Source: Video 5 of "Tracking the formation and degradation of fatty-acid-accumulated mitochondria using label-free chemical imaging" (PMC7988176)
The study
The authors use coherent anti-Stokes Raman scattering (CARS) and multiphoton autofluorescence microscopy to follow lipid-containing organelles in living MIAPaCa-2 human cancer cells kept below body temperature (24 °C) and then warmed to 37 °C.

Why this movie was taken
It most likely belongs to a set of time-lapse recordings of one live cell imaged first at 24 °C and then during rewarming to 37 °C by a stage-top heater, without a CO2 supply. The file carries no label, so this match is inferred from file order; which part of the temperature sequence it covers is unsure. Single greyscale panel, no dye: brightness is CARS signal in the C–H stretching region, strongest where lipid CH2 groups are abundant; protein contributes more weakly. Lipid droplets are normally bright round dots in this channel. 100 frames of 150 by 150 pixels; the paper's typical interval is 2.2 s per frame (about 220 s per sequence). No clock or scale bar is printed.

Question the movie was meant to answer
Do the shape, brightness and position of lipid-rich structures in the cell change over the recording, and if so, how?

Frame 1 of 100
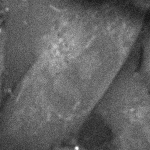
A MIAPaCa-2 pancreatic cancer cell lies spread between its neighbours, and CARS reports where its C–H-rich material sits. In such cells, ER and mitochondrial membranes give a moderate signal, while lipid droplets store triglycerides and cholesteryl esters in dense cores. Droplets exchange fatty acids with ER and mitochondria, and motors carry organelles along microtubules. Cooling slows enzymes and motors and makes membranes less fluid. The recording therefore tests whether lipid-rich structures change shape, position or lipid density, though its place in the 24 to 37 °C sequence is uncertain.

The cell appears intact and well attached: it is elongated, with a long, straight, taut free edge and no blebs. A smoother central region is probably the nucleus, its slightly brighter patches perhaps protein-rich nucleoli. Beside it, membrane organelles crowd into a granular cluster with small dark gaps that may be water-filled vesicles. The cell holds few obvious round droplets; the most intense dot lies outside its main body, near the gap between cells. Instead, several thin, rod-like structures stand out, possibly elongated mitochondria or membrane folds; contrast alone cannot decide. A neighbouring cell has a similar granular patch. One frame cannot show whether any of these organelles are moving.

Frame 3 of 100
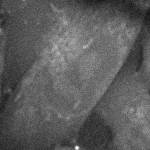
The cell's interior is moving while its outline holds still, which suggests that its organelles are being transported and bent. The rod beside the probable nucleus shifts slightly along its own length toward the granular cluster, and by the third frame it curves and its leading end is denser. The rod at the far end of the cluster tilts to a steeper angle, and the one along the opposite edge looks shorter. Because each rod changes differently while the free edge and the dense dot across the gap stay in place, stage drift cannot explain this.

Such independent bending and sliding fits flexible mitochondria pulled by motors along microtubules better than fixed membrane folds, though ER tubules remain possible. Apparent shortening could also be a rod tilting out of the focal plane. The cluster's granules and dark gaps rearrange too, probably as vesicles jostle. Motors still work at 24 °C, so this motion does not reveal the temperature.

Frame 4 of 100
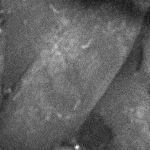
The rod beside the probable nucleus keeps bending as its leading end reaches a little farther toward the granular cluster. That end now turns sharply aside while the trailing end hardly moves, giving the rod a hooked shape. A flexible mitochondrion pulled at one end by a motor, or pushed against cytoskeleton, would probably bend this way; a contacting ER tubule could also drag it. This continued deformation strengthens the case for a flexible organelle over a fixed membrane fold, but does not prove its identity.

The rod on the other side of the nucleus looks longer and the outermost rod beyond the cluster shows a clearer kink, although either could simply lie more fully in focus. The cluster's granules regroup again. The cell's left side brightens diffusely together with the neighbouring cell, so a focus or signal change is likelier than new lipid. The long free edge stays taut, and no new droplets are evident.

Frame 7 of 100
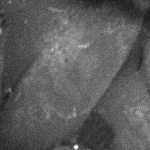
The cell keeps shuttling its slender organelles, and two rods have now travelled rather than only bent. The rod beside the probable nucleus has slid farther toward the granular cluster, and its trailing end, nearly still before, has followed, leaving a short hook. This order, leading end first and tail later, fits a flexible mitochondrion hauled from one end along a microtubule, though attachment to a moving ER tubule could do the same.

On the nucleus's opposite side, the second rod moves steadily away from the cluster and turns until it lies beside the small granules there; contact or fusion cannot be resolved. These opposed directions argue against bulk cytoplasmic flow and suggest separate local forces. The outermost rod holds its angle at first, then swings abruptly, as if a tether released or a motor engaged.

The earlier diffuse brightening has faded in both cells, supporting a signal fluctuation rather than new lipid. The cell's outline remains steady.

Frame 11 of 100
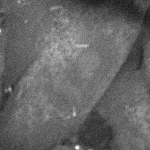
The organelles are still under separate local forces, but the pull on the rod beside the probable nucleus now looks more like tension. Its hook unfolds first, then its leading end stretches toward the granular cluster while the trailing end draws in slightly, leaving it nearly straight. A mitochondrion pulled along a microtubule would probably straighten this way as its tail is freed, though pull from an ER contact remains possible.

The outermost rod keeps turning over several frames, first arching and then reversing its tilt. This suggests bending between attachments rather than the single abrupt release suggested earlier. The rod across the nucleus has stopped travelling and stays upright beside its granules, perhaps tethered there.

Within the cluster, a few strong granules give way to a finer mesh, probably through rearrangement or focus change. No new droplets are evident, and the long free edge stays taut, so the remodelling remains internal.

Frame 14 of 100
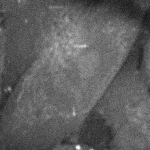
The cell's organelles have shifted from long hauls to small, local adjustments. The rod beside the probable nucleus stays nearly straight and creeps only slightly farther toward the granular cluster. Its leading part thins while its trailing end remains dense, consistent with a mitochondrion held under tension, although uneven focus along its length could look similar.

The outermost rod tilts a little more, then flattens and loses its arch, ending straight. This relaxation fits an elastic tubule whose bending load has eased, and its back-and-forth tilting suggests fluctuating forces rather than steady transport. The rod along the cell's opposite edge moves its far end slightly away from the cluster, then appears much longer in the last frame. Growth that quick is unlikely, so it has probably tilted into the focal plane.

The rod across the nucleus stays upright, supporting a tether there. The cluster's mesh becomes patchier, with dark gaps reappearing, but no new droplets are evident.

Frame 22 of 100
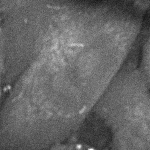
The cell is moving its slender organelles in bursts, with pauses between, as motor-driven cargo often does. The rod across the nucleus first contracts to a compact spot, probably by tipping partly end-on, then reappears at a shallow angle. After a brief stall it slides toward the long free edge and ends nearly parallel to it. This corrects the earlier idea of a firm tether: any attachment was temporary, and the rod may have switched to a track running along the cell cortex.

The rod beside the nucleus barely moves at first, then steps toward the granular cluster. Both ends advance together at nearly constant length, which fits transport better than stretching. At about the same time, the rod along the opposite edge bends and its far end swings outward, while the outermost rod tilts again.

Mitochondria remain plausible, though unproven, and no new droplets are evident. The steady main outline suggests local cytoskeletal forces rather than whole-cell movement.

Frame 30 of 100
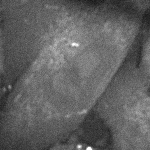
The rod beside the probable nucleus goes from riding its track to buckling. It stays straight at first, then arches as both ends dip, and between the last two frames (about 2 s at the paper's usual interval) it collapses into a short, very intense, two-lobed body. Lipid synthesis cannot be that fast. Because CARS rises steeply with the density of C–H bonds, existing membrane folded on itself or tipped partly end-on would shine this strongly. The arching beforehand suggests compression from opposing forces, perhaps motors pulling inward or a stalled leading end. Fission or a forming droplet is possible, but re-extension would argue against both.

Across the nucleus, the other rod swings away from the free edge and lines up with the granules rimming the nucleus, so the earlier idea of a switch to a cortical track looks unlikely. The rod along the opposite edge straightens and lies along that edge, then abruptly looks shorter, probably by leaving focus. The cell outline stays steady.

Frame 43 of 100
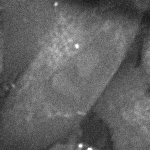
Two of the cell's slender organelles turn into compact, droplet-like dots within this interval, about half a minute at the paper's usual frame spacing, one abruptly and one in stages. The outermost rod fades, shows only as a short bent trace, and in the next step (about 2 s) is a round, intense dot that stays. The body beside the nucleus loses its two lobes and becomes a short straight rod, then tilts and rounds up several frames later.

The outermost body's peak signal more than doubles, but its summed signal is no greater than when it was a rod. This fits the same lipid gathered into less area; conversion of mitochondria into triglyceride droplets would be far too fast. True rounding of a soft, lipid-rich body that has lost whatever kept it elongated would do this; a rod standing end-on is the main alternative. Straightening while still short weakens my earlier folding explanation. A weaker granule appears in line with the tilting body and remains in the cluster, so a shed fragment cannot be excluded, although a neighbouring organelle is as likely. Lipid-rich rods, not only mitochondria, now deserve consideration; re-extension would favour reversible tipping or shape change.

Across the nucleus, the rod stays beside the rim granules and finally reverses its tilt, so local forces persist. The opposite-edge rod fades, probably out of focus, while the cell outline barely changes.

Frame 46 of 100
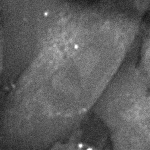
The outermost lipid-rich body is now being transported while it stays compact. It starts with a step of about its own diameter, turns and makes a faster one, then slows, covering about three of its own diameters in some 7 s as it skirts the granular cluster. The dot beside the nucleus barely shifts meanwhile, so this is local movement, probably a motor-driven run along a microtubule. A rod held exactly end-on would be expected to tilt and show its length during such a run. The persistent round shape therefore weakens my tipping explanation for this body and makes a true lipid droplet or a rounded, lipid-rich organelle more plausible, though its earlier rod form remains unexplained.

Across the nucleus, the rod swings back, reversing its latest tilt, and draws into a denser head near the free edge with a faint tail, so it still pivots or tips. Small dark gaps open in the cluster beside the stalled dot, probably as water-filled vesicles come into focus or push granules apart.

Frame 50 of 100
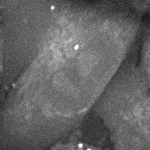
The outermost lipid-rich body turns round and retraces much of the path it has just taken: it creeps back, makes one fast step, then slows almost to a halt. It covers about two of its own diameters along the cluster's margin while staying compact. A reversal along nearly the same line fits a cargo carrying both dynein and kinesin on one microtubule track; purified vesicles carrying both motor types also run, pause and reverse (PMC10662051). Recoil on a tether is possible. Because the body again shows no rod shape, a droplet or rounded organelle becomes likelier, although a cargo's orientation could persist during transport.

The dot beside the nucleus instead stays in place and lengthens slightly into a tilted oval. This partial re-extension favours a reversible shape change or tipping over permanent conversion into a sphere; two touching bodies remain possible. Across the nucleus, the dense-headed organelle spreads back into a short rod, in line with a faint arc that probably follows the nuclear rim, so its compaction was also reversible.

The cluster's dark gaps become less distinct, as shifting vesicles or focus would produce, while the cell edge holds steady.

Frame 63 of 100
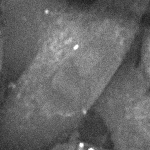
The outermost lipid-rich body reverses a second time: it edges outward a little farther, then makes one fast step back along the granular cluster toward its earlier far point, and creeps on. Shuttling back and forth over the same short path keeps favouring opposed dynein and kinesin on one track, though slipping to another microtubule is possible. It still shows no rod form, which keeps favouring a droplet or rounded organelle.

Across the nucleus, the short rod holds its shape, then compacts within a single step (about 2 s at the paper's interval) into a dot at the free edge and stays there for the rest of the interval, while the neighbouring rim arc persists. Its peak signal rises but its summed signal does not, so existing lipid is being gathered, not made. It has compacted and spread before, so contraction or tipping end-on remain possible, but this time it does not spread again.

The body beside the nucleus remains an oval that briefly swings flatter and returns without travelling, as a tethered, short elongated organelle would; this argues against a simple sphere. Beside it, a short, weaker rod becomes distinct in the cluster and persists, probably a mitochondrion or membrane stack that has moved into focus. The main cell outline holds.

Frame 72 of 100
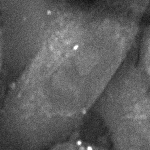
The cell's lipid-rich bodies are mostly held near their positions, with only short local movements. The outermost one drifts about half its diameter, mostly sideways to its former path and toward the cluster, with no fast step, as cargo with stalled or opposed motors might. Its slight dimming at the end comes with a dip across most of the cell, so it says nothing about its lipid.

The oval beside the nucleus rocks but neither travels nor rounds up, which further supports a tethered elongated body. The free-edge dot also stays compact for a further 20 s at the paper's interval, so its latest compaction lasts longer than a brief tilt. The weaker rod in the cluster shrinks to a small granule, so it was not as persistent as I suggested; tipping or leaving focus would explain this.

Across the gap, two intense round bodies shift farther into view, the nearer first, the other later. They sit within a neighbouring cell's rim, so they are probably its lipid droplets.

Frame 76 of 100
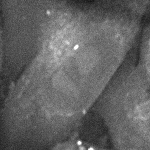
The cell's most lipid-dense bodies are in a pause, while the weaker organelles around them keep shifting. The oval beside the nucleus holds its place and tilt over about 9 s at the paper's interval, as a tethered elongated body would. The outermost body and free-edge dot also stay compact, with no clear run, so motors are probably stalled, balanced or disengaged.

Next to the oval, the granule in the cluster lengthens into a short, nearly flat rod within one frame, becomes compact again, then ends as an oblique rod. Such reversible changes fit a mitochondrion or other elongated organelle pivoting in and out of focus better than growth or loss of lipid.

The neighbour across the free edge gathers a brighter, mesh-like patch, probably membrane organelles regrouping or entering focus. Inside the nucleus, two broad patches stand out more clearly, consistent with protein-rich nucleoli, but the whole middle of the cell brightens in that frame, so a brief signal fluctuation explains the gain. No new droplets are evident in the main cell.

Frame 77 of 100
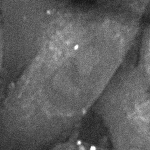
The cell stays in its pause: over this single step (about 2 s at the paper's interval), none of its lipid-dense bodies makes a run. The oval beside the nucleus pivots slightly more upright and looks a little shorter while its centre stays put, the same rocking as before. This fits a short, tethered body nudged by thermal motion or weak motor forces, and gives no sign of lipid gain or loss. The outermost body and the free-edge dot also hold their places.

The granular cluster and the nucleus dim together by over a tenth, so the nucleolus-like patches and the cluster's oblique rod become less distinct, while a thin streak near the opposite edge sharpens. Because the nucleus's diffuse signal falls as much as the organelles', and the cell's two sides do not follow, an uneven fluctuation of the signal during the scan is likelier than a focal shift or a loss of membrane lipid.

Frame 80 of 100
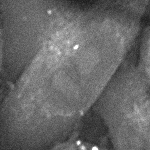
The cell's pause is ending, with one short run while its other dense bodies make only small adjustments. The free-edge dot holds still, then in the last step (about 2 s at the paper's interval) moves roughly its own diameter around the corner of the cell, toward the end of the nuclear-rim arc. The outline stays put, so local motor transport or release of a tether is likelier than cell movement, although one step cannot separate these.

The oval beside the nucleus leans flatter and looks slightly longer, reversing its last tilt around a fixed centre, as a tethered elongated body would. The outermost body edges a fraction of its diameter. The nucleolus-like patches and cluster granules regain contrast as the signal recovers across the cell, so their earlier fading was not lipid loss.

Across the free edge, the neighbour's mesh breaks into smaller patches, through regrouping or focus change. In the cell across the gap, a third dense round body emerges between the two probable droplets, probably coming into focus.

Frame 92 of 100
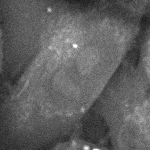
The cell's free-edge dot carries its short run on for one more step of about its own diameter, then turns back, so no sustained transport begins. Over roughly 9 s at the paper's interval it retraces its path and passes its old position along the free edge, then drifts partway down again, as cargo on a loose tether or with opposed motors would. The oval beside the nucleus rounds up, then lengthens slightly with the opposite tilt, consistent with an elongated body pivoting. The outermost body wanders and ends about half its diameter farther out.

Along the opposite edge, the thin rod returns gradually as a long, straight line. Its faint end-points were already nearly in place, so it probably entered focus rather than grew; a mitochondrion or membrane fold remains possible.

In the cell across the gap, the nearest probable droplet abruptly loses most of its signal and shifts aside, while the third brightens later. Movement through focus explains this better than rapid lipid breakdown and synthesis.

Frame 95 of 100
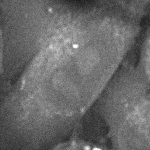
The thin rod along the opposite edge is bending and compacting, so it behaves as a flexible, mobile organelle rather than a fixed membrane fold, which I had left open. It first takes on a shallow S-shape with both ends nearly in place. Its end nearer the granular cluster then swings outward to the cell margin as the rod fades, and in the last step (about 2 s at the paper's interval) its far end draws in. The rod finishes at little more than half its length, with a denser head and a short tail.

The signal rises only as the rod shortens, which suggests existing lipid packed into less area rather than new lipid. Its summed signal roughly doubles as well, more than gathering alone would give if signal simply added up, so the rod has probably also come into better focus, or the steeper-than-linear CARS response contributes. This bend-then-compact sequence resembles the earlier collapse beside the nucleus. Compression by opposing motors, loss of whatever held it extended, or tipping partly end-on could produce it.

The oval rocks to a flatter angle without travelling, and the outermost body and free-edge dot barely move, so the force on the rod is probably local.

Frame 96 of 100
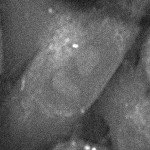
The cell's lipid-dense bodies stay tethered over this single step (about 2 s at the paper's interval), changing shape slightly without a run. The oval beside the nucleus lengthens a little and shows a faint waist, recalling its two-lobed form after the early collapse. A folded or pivoting elongated body could look this way, but the waist keeps two touching droplets possible; one frame does not show fission.

The opposite-edge rod loses its denser head and becomes more even along its still-short length, while its summed signal hardly changes. Its lipid is therefore probably redistributed along it, or tilt and uneven focus made the head; either way the rod stays short and intense.

In the granular cluster, the short smear near the oval condenses into a rounder granule. The nucleolus-like patches and nuclear rim stand out more clearly mainly because the signal dips on both sides of them, so nothing in the nucleus need have changed. The outermost body and free-edge dot barely move.

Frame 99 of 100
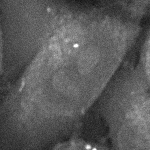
The neighbouring cell across the free edge is transporting a small granule away from the margin of its mesh-like patch, the clearest run of this interval. Over about 6 s at the paper's interval the granule first moves sideways, then turns and keeps going, covering about four of its own diameters while the cell outlines hold still. This curved path fits a motor-driven vesicle or small droplet better than random jiggling, though its contents are unknown.

In the main cell, motion remains local. The opposite-edge rod keeps flexing: its far end swings out along the margin while its denser head returns briefly and then spreads, so the head does fluctuate. The oval beside the nucleus loses its waist without splitting, which weakens the idea of two touching droplets. The outermost body wavers, then drifts outward by about half its diameter, and the free-edge dot weakens into a short streak without travelling.

The granular cluster, nuclear rim and nucleolus-like patches fade together with the rest of the field, so a dip in the overall signal is likelier than lipid loss.

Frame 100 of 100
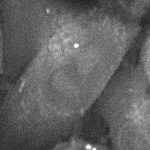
The cell ends the recording with its organelles still mobile and its lipid-dense bodies held near their places. The neighbour's granule continues its run for about one diameter, farther from its mesh-like patch, so motor transport remains the likeliest explanation.

In the main cell, the oval beside the nucleus rounds up around a nearly fixed centre. This fits a tethered body tipping or relaxing, with no sign of fission. The opposite-edge rod straightens and its denser part passes to the far end, so that density is not a fixed lipid store. The granule beside the oval again becomes an oblique rod, but cluster gaps and the nuclear rim sharpen as the signal recovers across most of the field, so part of this is contrast.

Across the movie, lipid-rich structures change shape and position repeatedly within a steady outline, and three rods have become compact bodies that stay compact and intense. Their summed signal is no greater than that of the rods they came from, so the change fits existing lipid being gathered, not net synthesis, and the motion alone cannot reveal the temperature.

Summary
In this cell, lipid-rich rods collapse one after another into compact, dot-like bodies while the cell body stays anchored. Times assume 2.2 s per frame. For the first minute, four slender rods slide, bend and swing independently (frames 1–29), so neither stage drift nor bulk flow explains them. The rod beside the nucleus then arches and collapses within one step into a short, intense body (64 s, frame 30), rounding up by about 86 s. The outermost rod becomes a dot within one step at 73 s (frame 34), and the rod across the nucleus at 117 s (frame 54), after two brief, reversible compactions. The fourth, along the opposite edge, shortens and brightens at 207 s (frame 95) but is still a flexing rod at the end. The outermost body shuttles along the granular cluster, reversing twice (about 92–125 s), as motor cargo would. The body beside the nucleus stays nearly in place and rocks between oval and round. The outline barely changes, with no blebbing.

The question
Yes: lipid-rich structures change shape, brightness and position. Frames 1 and 14 show rods; frames 50, 80 and 100 show compact bodies. Each collapse takes a step or two, but the compact state lasts: over two minutes for two bodies and about 100 s for the third. Their peak signal rises about 1.5- to 2.5-fold while their summed signal does not increase, so existing lipid is gathered rather than made; some saturation and one focal plane limit this.

Two other recordings of the same cell support true shape change over the end-on tipping I often favoured. In Video 4, which appears to precede this one, the rods I could follow stay rods throughout; in Video 6, which appears to follow it closely, the dense bodies are dots throughout, one of them lying where the opposite-edge rod was. The order is inferred from matching positions. The authors' captions speak of fatty-acid-accumulated mitochondria degrading in a live cell, with rewarming from about 380 s. That series probably includes this cell, so the collapses may be that event, but this movie shows neither temperature nor organelle identity.

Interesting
1. Four similar rods change at different times, so each seems to cross a threshold alone. If they are mitochondria, loss of membrane potential is one candidate: uncoupled mitochondria shorten from tubes into globules without fission, within minutes (PMC5762872). Melting of ordered lipid is another, but bulk cholesteryl ester stays solid at 37 °C (PMC9938224), so another lipid or phase change would be needed. Confidence is high for the shape change and low for either cause. A potential dye, a droplet dye and hyperspectral CARS with logged temperature would separate them.

2. The outermost body travelled and reversed twice over nearly the same line while the one beside the nucleus stayed put. Opposed dynein and kinesin could drive the first, and an ER or nuclear-envelope contact could hold the second. Confidence is moderate for active transport and low for the tether. Nocodazole, motor inhibition and an ER label would test both.

3. The rods beside the nucleus and at the opposite edge bent before shortening, and the outermost one showed a bent trace, but the one across the nucleus did not visibly arch first. Compression by motors may therefore help but is not required; loss of internal stiffness or tension could suffice. Confidence is low. Fast 3D imaging with labelled microtubules, with and without motor inhibition, would separate these.

